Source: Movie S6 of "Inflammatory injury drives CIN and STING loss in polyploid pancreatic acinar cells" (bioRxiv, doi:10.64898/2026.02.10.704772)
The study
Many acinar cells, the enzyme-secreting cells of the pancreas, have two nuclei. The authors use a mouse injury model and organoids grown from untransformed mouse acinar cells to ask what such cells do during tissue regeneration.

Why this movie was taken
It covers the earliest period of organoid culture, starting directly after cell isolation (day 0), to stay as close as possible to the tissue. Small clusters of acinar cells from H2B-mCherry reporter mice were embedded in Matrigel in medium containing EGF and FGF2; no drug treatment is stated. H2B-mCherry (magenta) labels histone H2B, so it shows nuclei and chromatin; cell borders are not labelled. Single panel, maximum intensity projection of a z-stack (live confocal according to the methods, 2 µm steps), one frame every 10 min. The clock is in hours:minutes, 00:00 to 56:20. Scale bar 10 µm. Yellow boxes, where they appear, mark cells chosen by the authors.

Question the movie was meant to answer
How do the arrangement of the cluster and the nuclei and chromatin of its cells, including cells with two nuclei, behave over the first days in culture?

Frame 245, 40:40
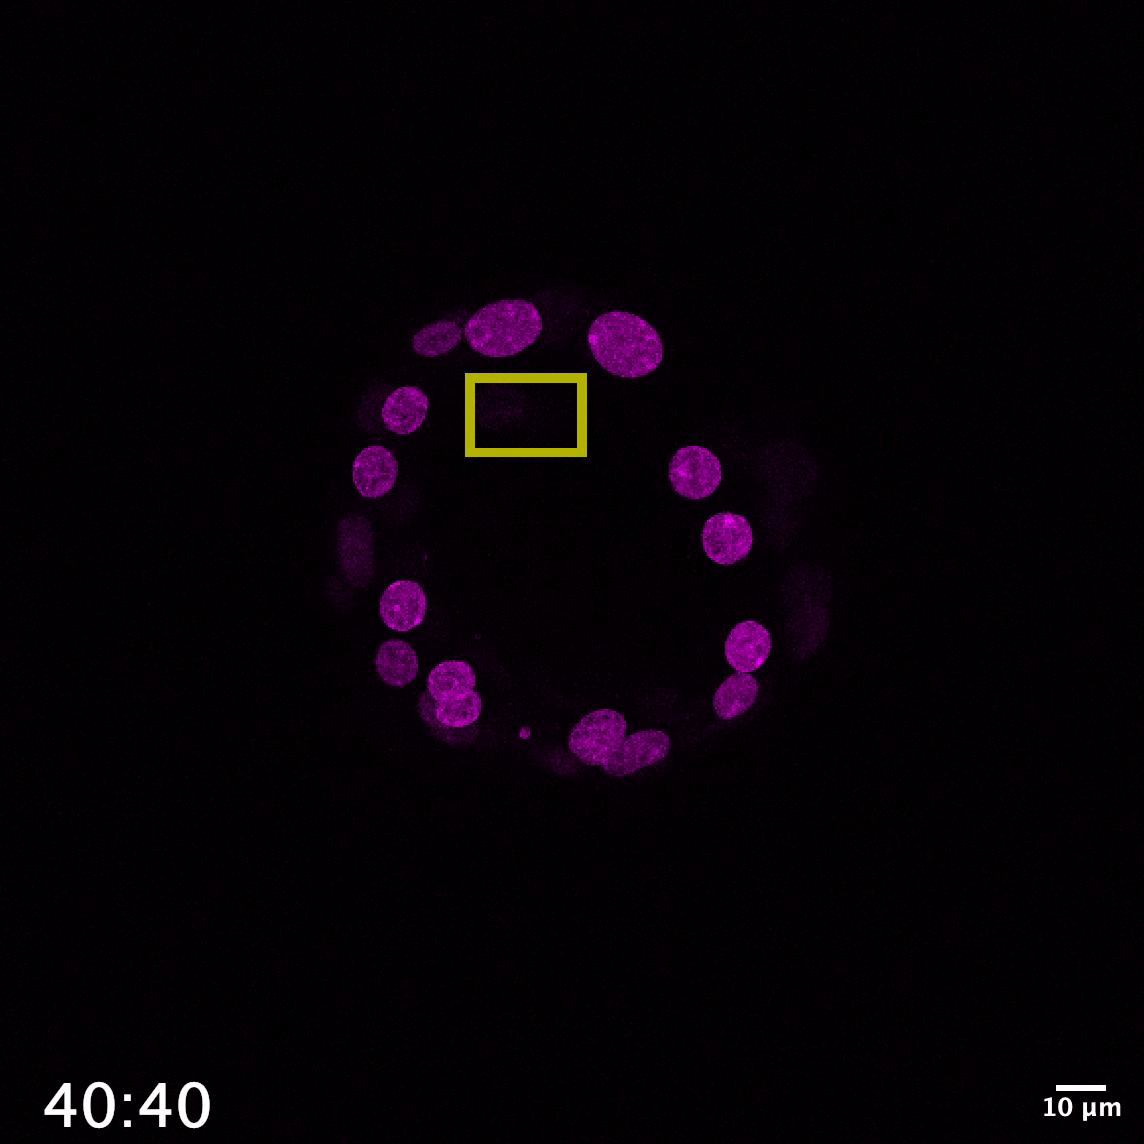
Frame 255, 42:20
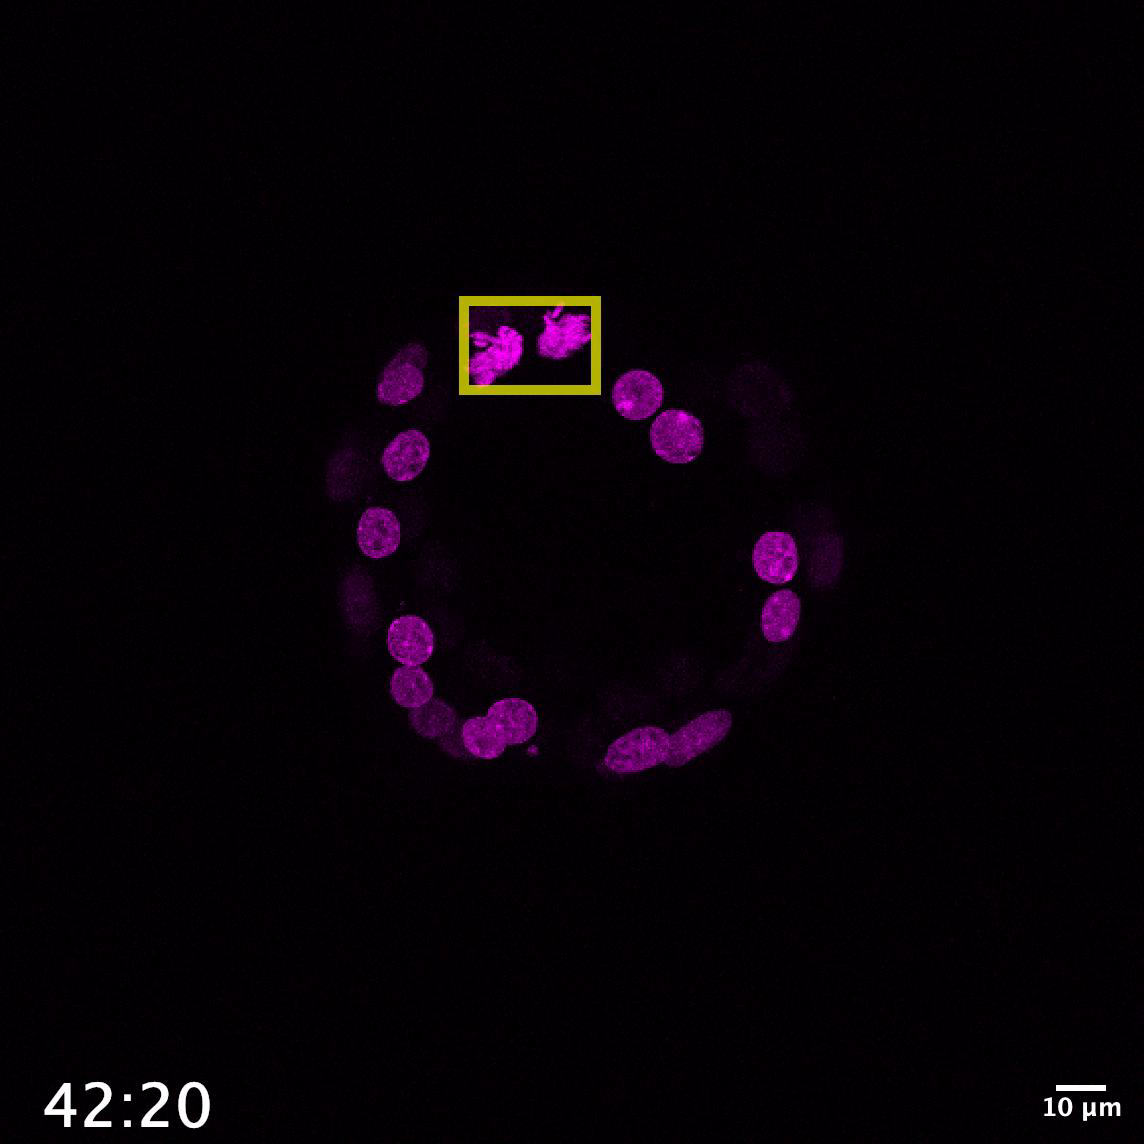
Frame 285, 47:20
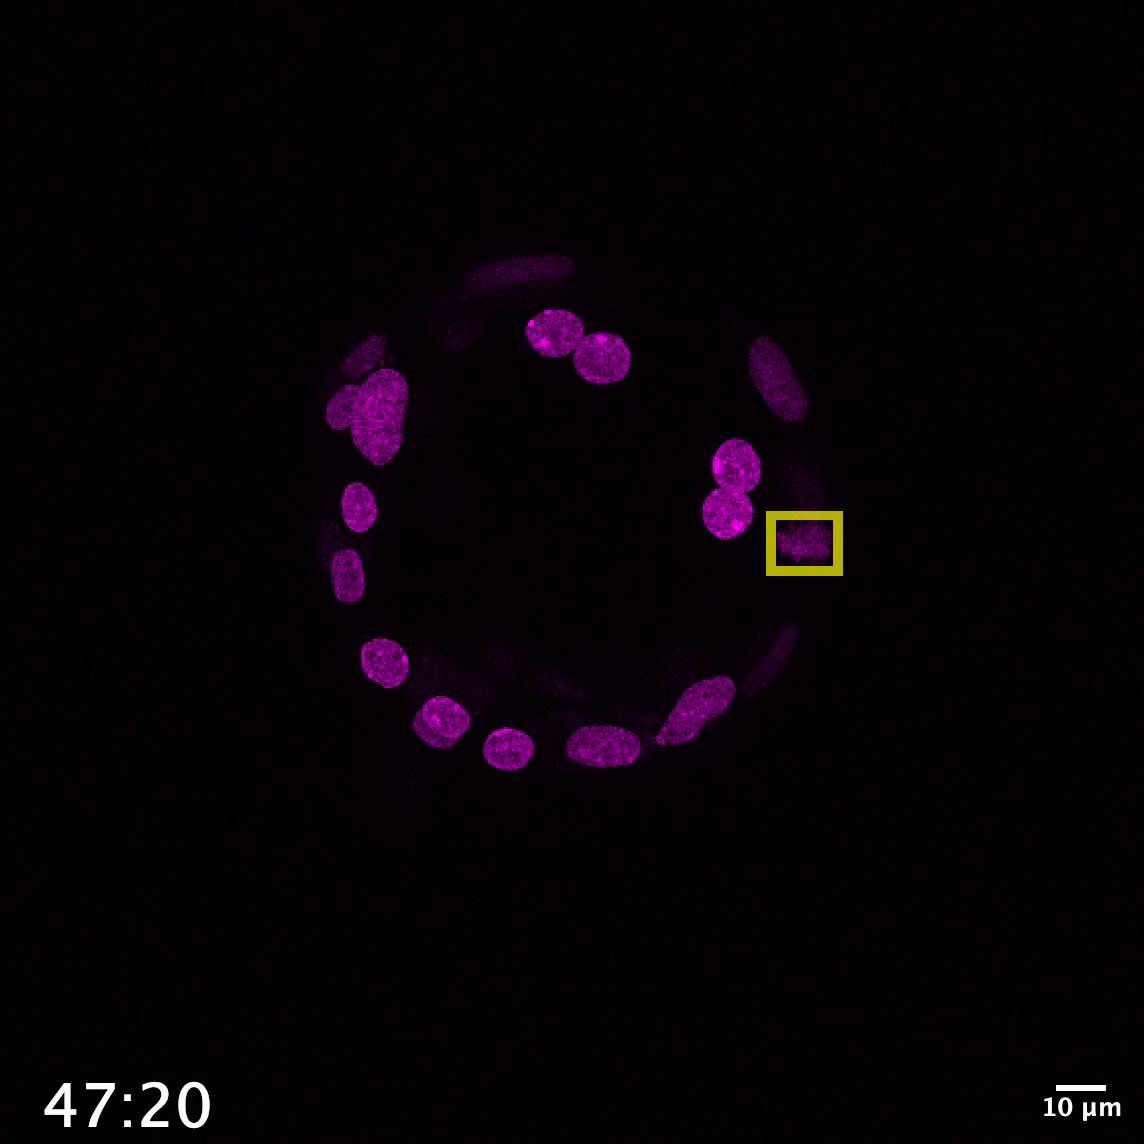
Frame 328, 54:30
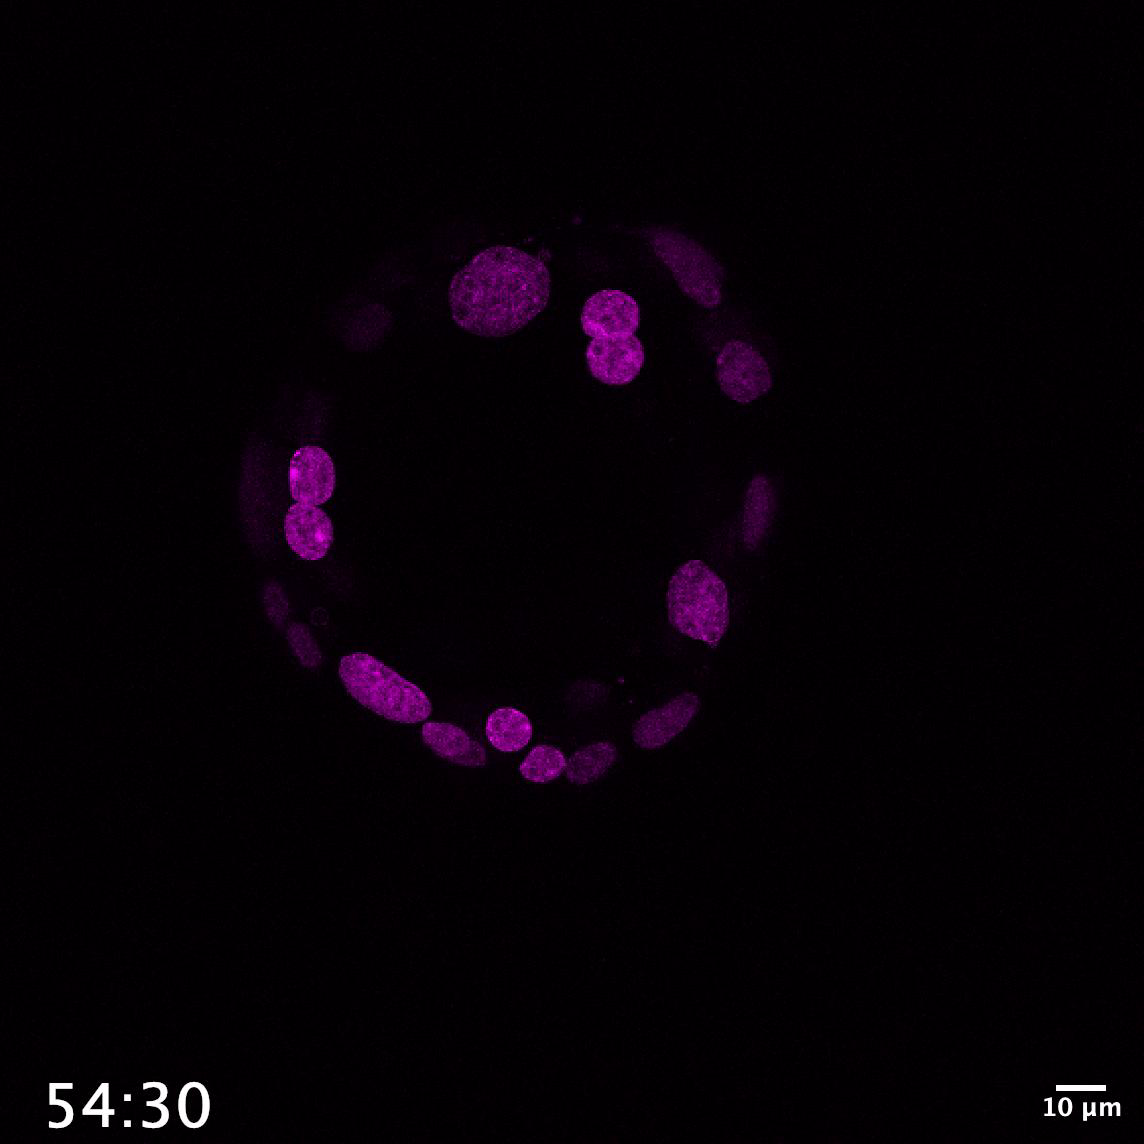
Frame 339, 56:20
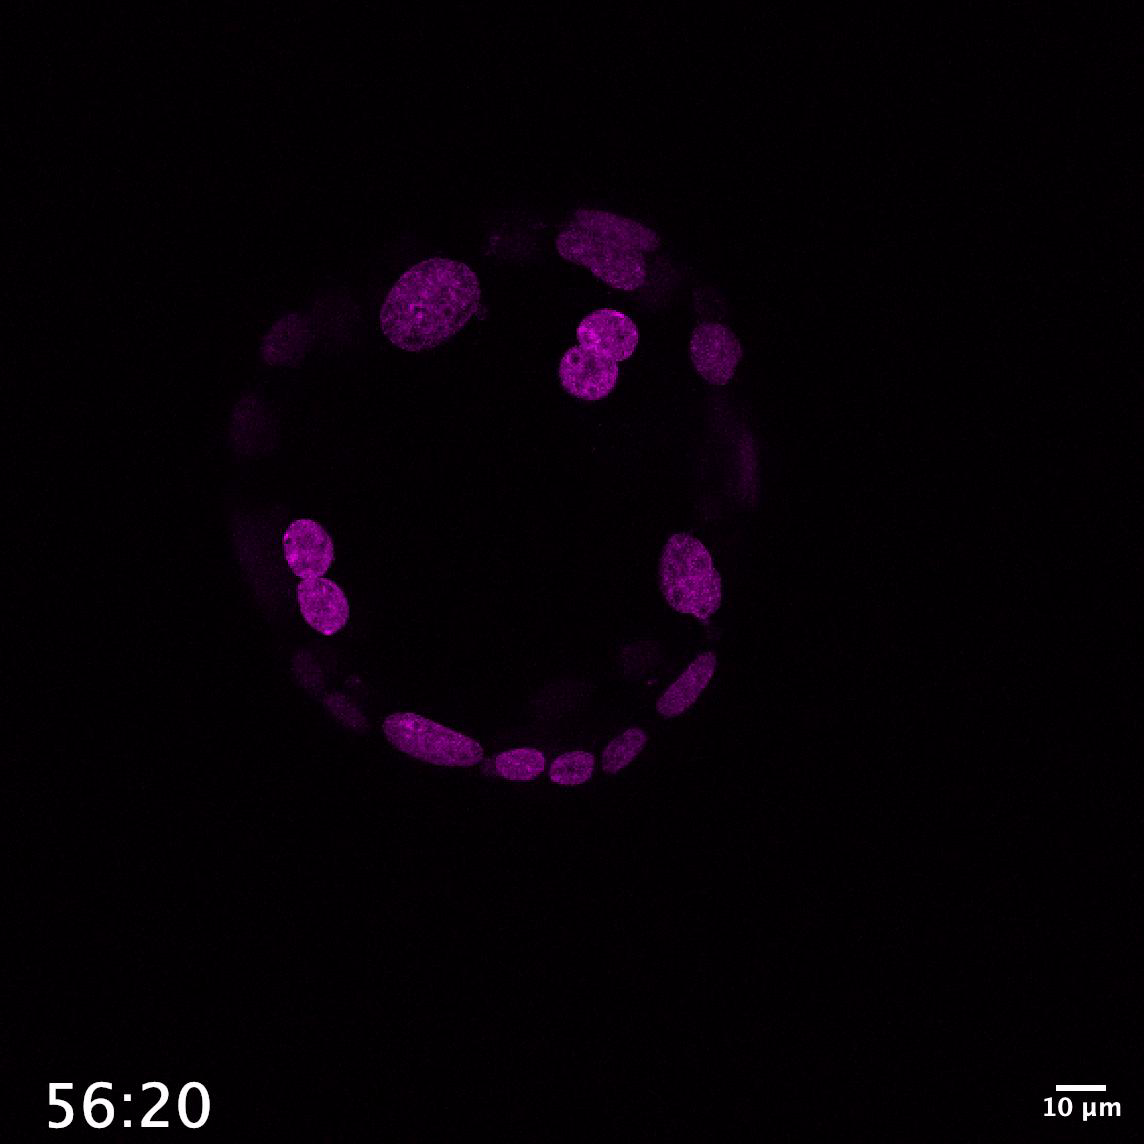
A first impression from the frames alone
Possible chromatin remnant between sister nuclei hours after anaphase, followed by a nuclear bud lasting about 10 h. Frames: anaphase is at 39:40, but the sisters are still abutting at 45:00. As they move apart, small H2B-positive specks lie between them (about 46:40-48:10), and the right-hand sister keeps a small bud, initially facing its sister, at 46:40, 49:50, 51:30, 53:00, 54:30 and 56:20. Inference: a thin bridge or trapped chromatin from the pooled division may have persisted for hours and retracted or broken when the sisters separated. That would link joint mitosis to late DNA damage and would also bear on whether abscission was delayed.

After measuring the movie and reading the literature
Persistent nuclear bud after a faulty first division
After one two-nucleus pancreatic cell divided with a piece of chromatin lagging behind, the two new nuclei stayed side by side for almost six hours, and when they parted one of them carried a small chromatin bud on the side facing its sister until the movie ended about ten and a half hours later.

The bud is real, but it is one bud on one of six daughter nuclei, from one of three boxed divisions in a single organoid. Its origin cannot be proved from this projection.

A binucleated acinar cell, with two smooth nuclei, divides with both nuclei condensing together. At 39:40 a separate dot of chromatin lies between the anaphase masses, and the authors mark it in Fig. 3A. The daughter nuclei then overlap or touch for almost six hours. The first dark gap appears at 45:20-45:40. From 45:50 the right-hand nucleus carries a knob 1-2 um wide at the tip that last met its sister, and apart from short dim spells it is seen until 56:20. In several stretches it is a round body on a neck. It travels and turns with its nucleus, so a fold or passing debris fits poorly.

A shape score finds it in 41 of 64 frames, against 2 of 56 for a similarly bright daughter of another division. The score fails on dim nuclei, where it fires almost always (65 of 67 and 29 of 30), so the images are the main evidence.

The reported specks are mostly this bud. A faint diffuse signal at 48:00-49:00 exceeds both flanks and fades as the gap widens; it may be an out-of-focus bud or another body. No thread is resolved. A bright focus on the contact line at 41:30-42:10 exceeds chance, but at 44:00-45:20 there is none, so the lagging dot is not followed into the bud.

The other two boxed divisions also went wrong: one left fragments for more than two hours, the other a bridge that shrank to tails within 10-20 minutes. None of their four daughters showed a lasting bud, although two were dim. An anaphase error therefore does not by itself predict a bud.

The likeliest explanation is that missegregated chromatin rejoined one daughter. An unseen bridge or a later hernia of the nucleus remain possible. DNA damage and abscission are untested, since there is no damage or membrane marker.

The paper reports the anaphase error but no passage found follows these daughters. Buds from bridges, without visible bridges and late in interphase were timed in HeLa cells, and bridges lasting about 10 h are known. What remains new is a single long track in an untransformed primary cell.

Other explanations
(1) Very thin bridge held for about 6 h and broke or retracted at separation, about 13%. For: bud appears at the last contact point; faint gap signal at 289-295. Against: no thread; gap signal is diffuse and comes after a clear dark gap. In the third division the visible bridge was reduced to tails within 10-20 min and faded by about 1 h. (2) Interphase herniation or pinching of an otherwise normal nucleus, about 17%. For: bud first clear at separation, when the nucleus is tapered; known in other cells. Against: visible error in the preceding anaphase; knob outlasts contact by 10 h. (3) Overlapping small nucleus or debris, about 6%. For: projection only; dim gap body at 289-295 may be this. Against: knob travels and turns with the nucleus for 10 h. (4) Compression or display artefact, about 4%. For: block edges and saturation are present, and affect the faint haze. Against: knob persists over dozens of frames with changing shape.

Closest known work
Nearest: PMC2851613 (opened), HeLa H2B-GFP time-lapse under low hydroxyurea. Same: buds arise from bridges (29% of 344), at the end of mitosis without a visible bridge (28%) or by late protrusion (43%, one at 10 h). Differs: tumour line with replication stress. PMC7347108 (opened): bridges persist into interphase, median lifetime about 10 h, break by actomyosin force and leave stubs; no bridge is resolved here. PMC8505897 (opened): bridges may break in mitosis or stay into interphase. PMC3206950 (abstract only): interphase budding with a chromatin stalk. PMC5355243 (abstract only): missegregation in divisions of binucleated cells. Left as new: only the setting, one bud tracked for 10.5 h after a joint division of an untransformed primary acinar cell without drug.

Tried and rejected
First crops had a wrong vertical offset, redone in a check. Automatic score rejected as stand-alone proof: it fires on dim smooth nuclei (65 of 67; 29 of 30). Contact-line focus as proof of a continuous remnant rejected: chance level at 265-273. Dim gap body as a bridge rejected: diffuse, late, not a thread. A general rule that joint division leaves buds rejected: 1 of 3 divisions. DNA content of the bud not estimated: projection, display saturation and compression.

